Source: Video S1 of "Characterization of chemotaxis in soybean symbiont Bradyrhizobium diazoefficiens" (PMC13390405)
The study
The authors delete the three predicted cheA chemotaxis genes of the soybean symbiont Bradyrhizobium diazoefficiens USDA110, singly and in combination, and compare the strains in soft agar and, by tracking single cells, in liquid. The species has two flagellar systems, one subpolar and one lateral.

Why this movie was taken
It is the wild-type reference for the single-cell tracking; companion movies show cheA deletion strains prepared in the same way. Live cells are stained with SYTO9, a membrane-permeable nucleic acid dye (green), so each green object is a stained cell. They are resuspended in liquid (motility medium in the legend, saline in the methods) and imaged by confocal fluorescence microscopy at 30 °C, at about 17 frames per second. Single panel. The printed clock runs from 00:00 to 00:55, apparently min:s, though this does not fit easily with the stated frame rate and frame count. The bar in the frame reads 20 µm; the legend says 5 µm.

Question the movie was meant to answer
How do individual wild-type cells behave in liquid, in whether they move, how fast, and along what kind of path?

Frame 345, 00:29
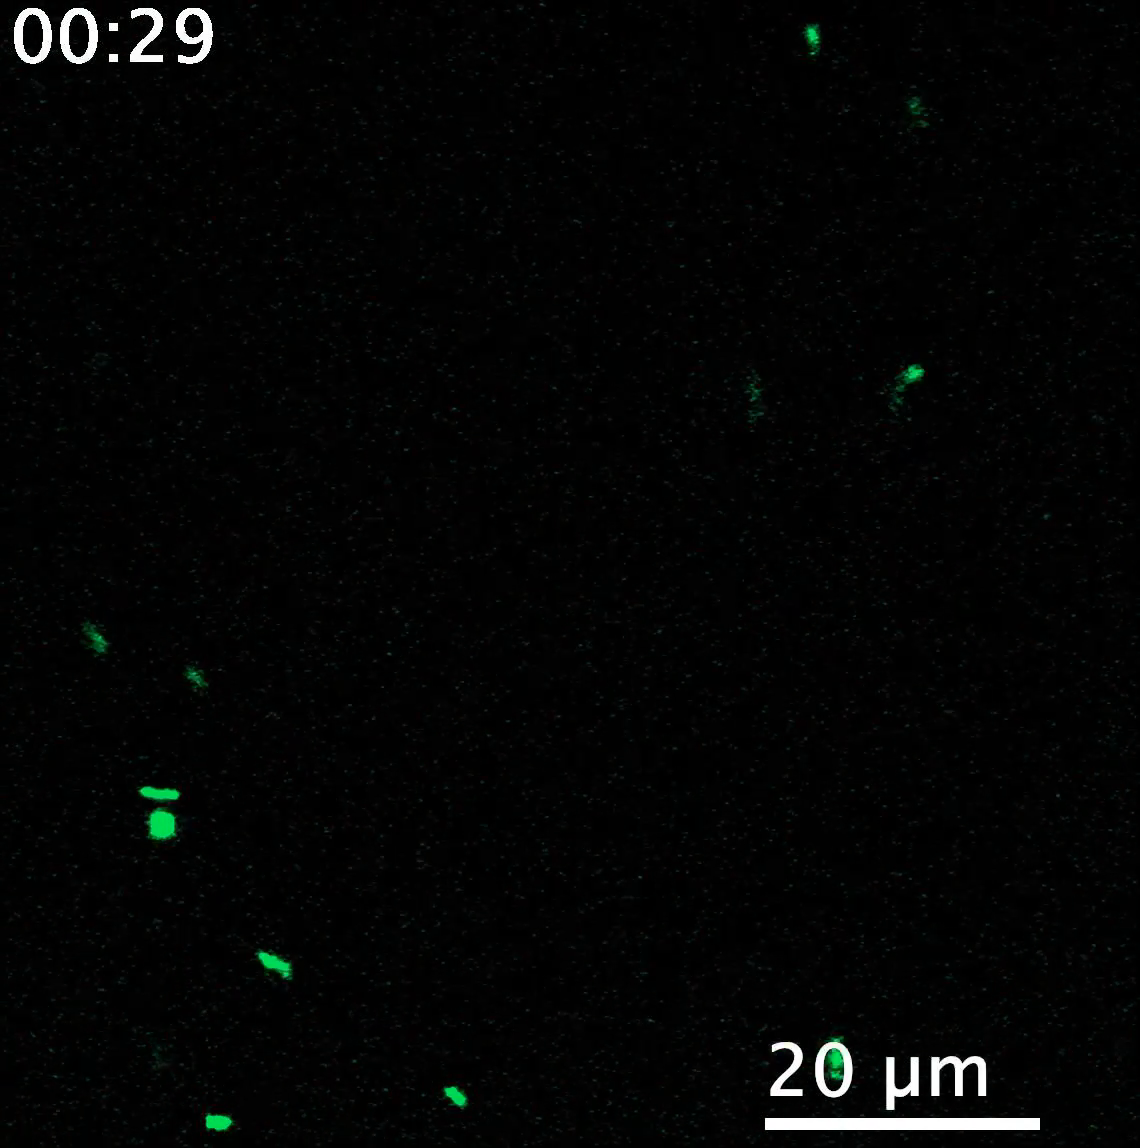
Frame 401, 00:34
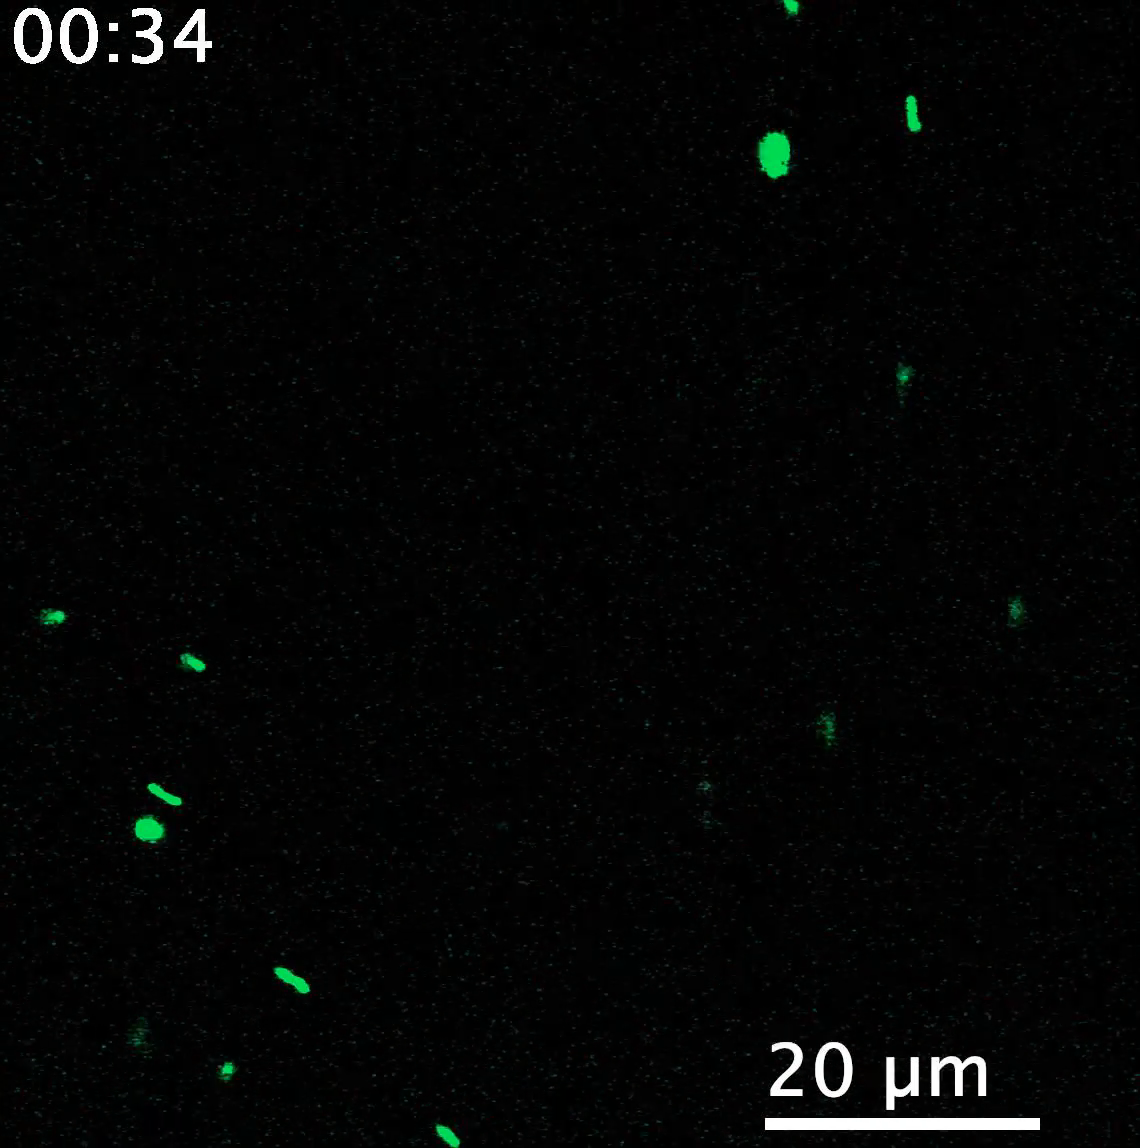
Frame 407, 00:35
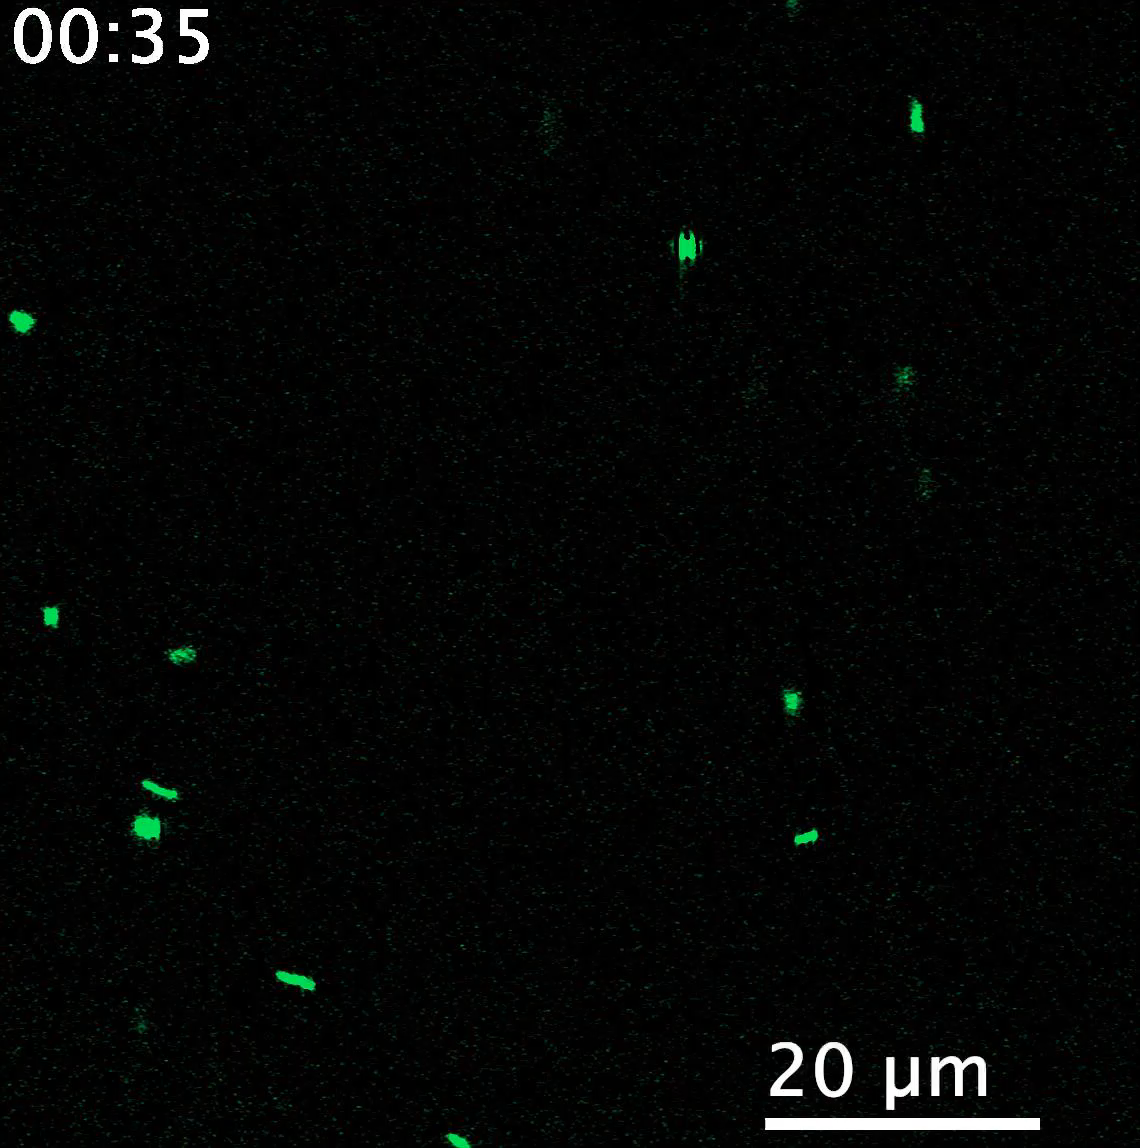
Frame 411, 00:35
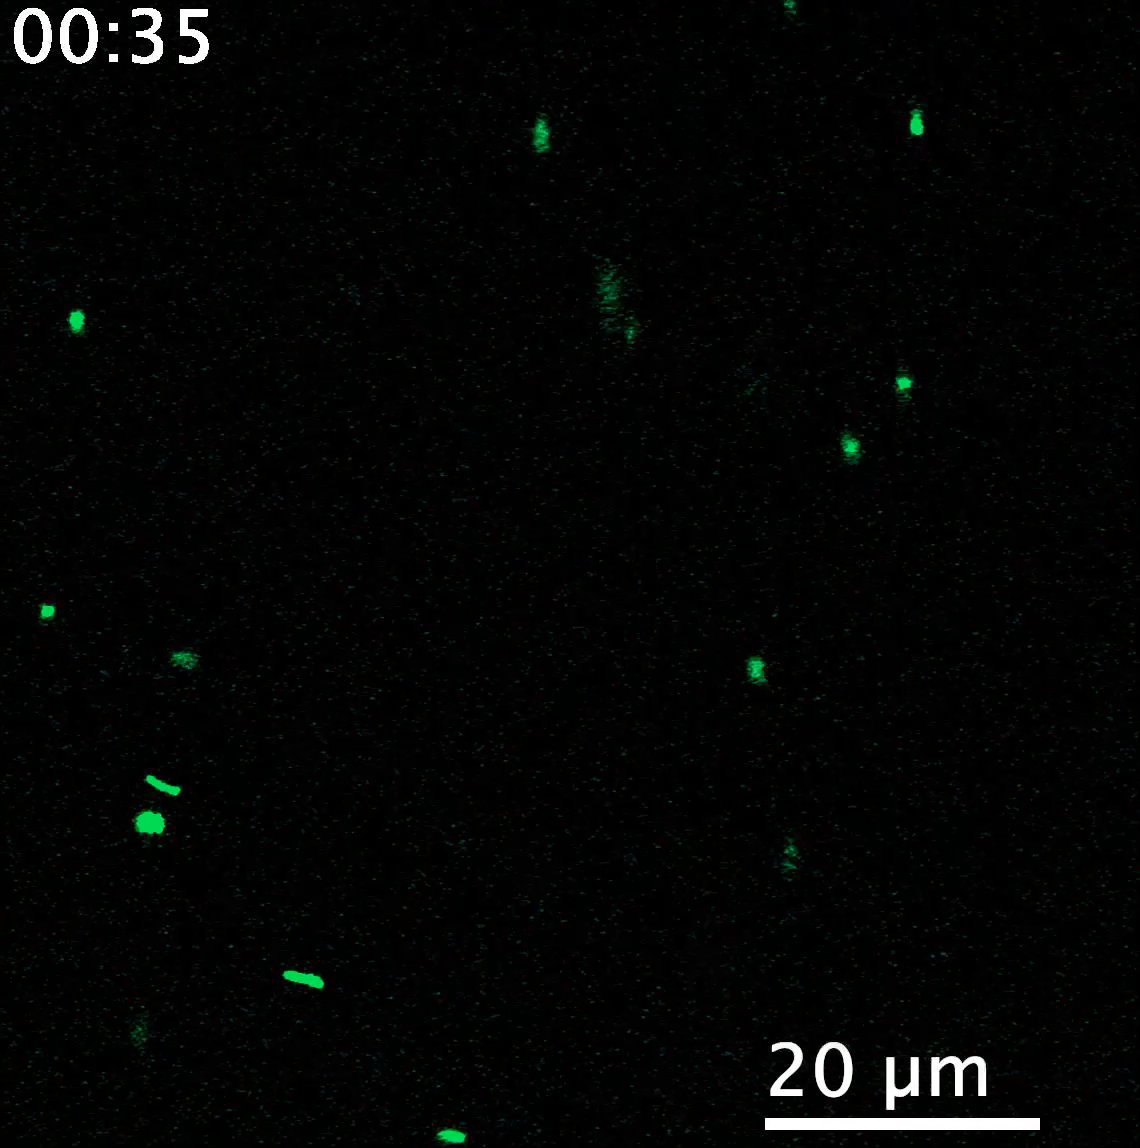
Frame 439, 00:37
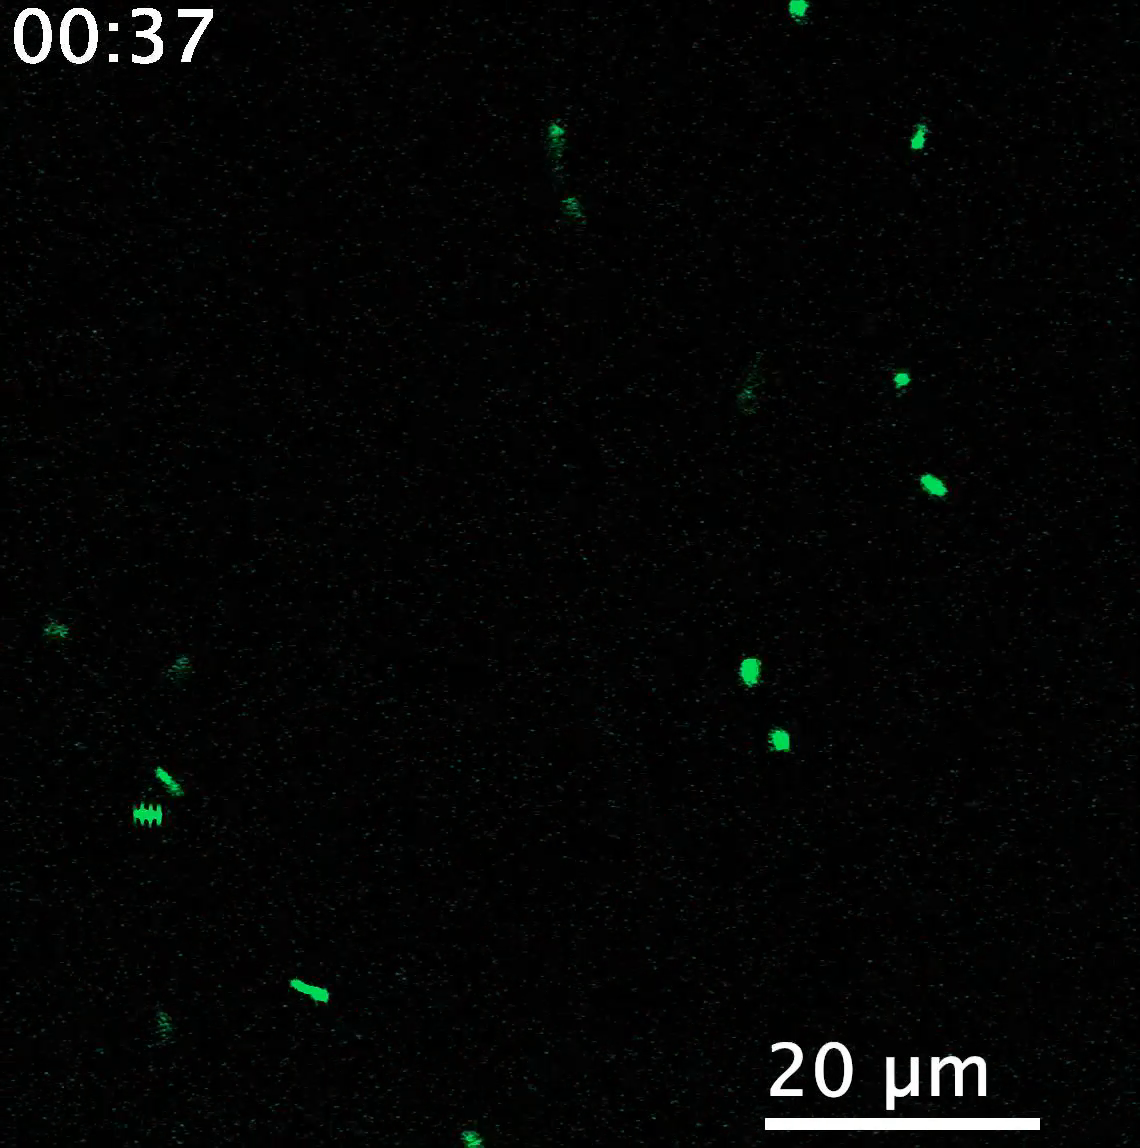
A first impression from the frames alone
A sustained slow swimmer is several-fold slower than its neighbours, then stops completely. Seen: the notes record about 25 µm net in 5 s (5–7 µm/s by the clock), with neighbours near 18–20 µm/s, followed by about two seconds within about 1 µm. Established: the species has two flagellar systems. Inference: the slow, steady mode may reflect one system working alone, partial flagellation or low motor energy. A full stop after steady progress differs from the uniform slowing expected of viscous or wall drag alone.

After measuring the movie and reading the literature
A slow bacterium pauses, then swims off again
One wild-type soybean-root bacterium swam about three times slower than the fastest cells around it, paused for about two seconds, then set off in a new direction for a few micrometres before fading from view; about half of the swimming cells in the movie were also slow, and one cell cannot show whether they are a separate kind of swimmer.

What would explain this cell was not tested: no flagella are labelled, no flagellar mutant was filmed, and the depth of the glass is unknown. The one population test available, whether swimming speeds form two groups, is undecided (Silverman p = 0.086 for 25 tracks, 0.052 for 22; BIC does not choose).

What is seen is one wild-type cell of 25 tracked swimmers. It climbs at 5.0-7.8 µm/s net between frames 363 and 411, then gains only 0.15 µm in 2.2 s. Three fast neighbours average about 19 µm/s. At the stated 17 fps speeds would be 1.46 times higher and the pause 1.5 s. Before frame 363 it is briefly lost from focus, so the earliest part is inferred.

Two parts of the reader's account need correcting. The cell does not stop for good: at frame 439 it sets off in a new direction for about 3.9 µm in half a second, then dims, a move Brownian motion would almost never give. And it is slow only beside the fastest cells: 14 of 25 tracks are at or below 10 µm/s and it ranks sixth slowest. Some of the slowest tracks may not be swimmers.

During the pause diffusion is close to that of idle cells. Against free drifting, net displacement is unusually small and one MSD window flattens, so a light surface contact remains possible; one-step jitter is also larger than in idle cells. A steep climb through depth would need about 70 µm in 4 s and is excluded in practice. A single flagellar system is poorly supported: published means are 17.2 and 26.9 µm/s.

In the four mutant movies one related event was confirmed, in ΔcheA1; two ΔcheA2 hits were defocus jitter, one was not viewed, and two strains gave none.

The paper plots mean speeds, run lengths and run fractions and speed histograms with a low peak overlapping dead cells, but no pause durations. Its filter wants 4.25 µm of path in five frames; by my every-second-frame estimate this cell reaches 3.9 and six of 25 tracks fall short, so some real slow swimmers are probably discarded.

Nearest known is the 2016 study of this strain, with a fall to 2.4 µm/s and restart at a reversal; Rhodobacter sphaeroides stops and restarts similarly. What is new is one longer pause in one slow cell: a further case of known behaviour, low interest.

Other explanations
1. Transient surface contact or tether in the pause (about 30% as contributor): for, MSD flattening and very small net displacement, and the 2016 paper describes swimming and attachment at glass; against, lag-1 jitter is larger than in idle cells, and the cell restarts.
2. Low motor energy, partial or damaged flagellation (about 30% for the slowness): compatible, untested.
3. A distinct slow mode in the population (about 15%): for, borderline Silverman values and an empty gap from 10.0 to 12.7 µm/s; against, BIC does not choose, 25 tracks, several mere focal-plane crossings.
4. One flagellar system alone (about 5-8%, overlaps 3): published means are 17.2 µm/s lateral-only (ΔfliC), 26.9 subpolar-only (ΔlafA), 28.8 wild type; this cell, at 6-7 (about 10 at 17 fps), is below both, and lateral-only cells swim irregularly. Untested here.
5. Fast cell moving steeply in depth (about 3%): hiding 19 µm/s would need about 70 µm of depth in 4 s, yet the cell is detected throughout 363-411.
6. Meeting the second cell: that cell appears around frame 419, after the pause began, so it did not start it; it could bear on the restart, cannot tell.
7. Drift (under 2%): idle cells move only a few µm in tens of seconds.

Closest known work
PMC4823718 (opened), the nearest: wild-type, ΔlafA and ΔfliC B. diazoefficiens tracked singly. Same: a reversal with a fall to 2.4 µm/s and restart; mixed track shapes; cells near glass. Differs: wild-type smooth runs average 28.8 µm/s; a 2 s pause in a 6 µm/s cell is not in the passages read. What is left as new is that single example.
PMC9198570 (opened): Rhodobacter sphaeroides stops, is buffeted by Brownian motion and restarts in a new direction. Same pattern, other species, motor stop demonstrated.
PMC13188907 (abstract only): pauses with reorientation in Pseudomonas in soft agar.
PMC12918737 (opened): Tad pili and surface sensing in this strain; no single-cell pause in the passages read.

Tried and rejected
No near-identical successive kept frames. The run-plus-pause search gave seven hits in all: this cell, two more in wild type, one in ΔcheA1, three in ΔcheA2. Of the other six, four were viewed: one ΔcheA1 real, two ΔcheA2 and one wild-type faint or multi-lobed spots. One wild-type (91-121) and one ΔcheA2 hit were not viewed. Null test: 0 of 300 Brownian tracks with D 0.15 pass the straight-run rule, but 31 of 300 do with D 0.35 and 0.2 µm noise, so the slowest of the 25 may include non-swimmers. Dropping tracks with 8 µm excursion or less did not settle bimodality. Some tracks join cells, and mutant movies used slightly different detection, so mutant speeds are qualitative. My first statement that the spread was simply continuous, and the count of ten, were wrong or too strong and are withdrawn. Checks gave no output.

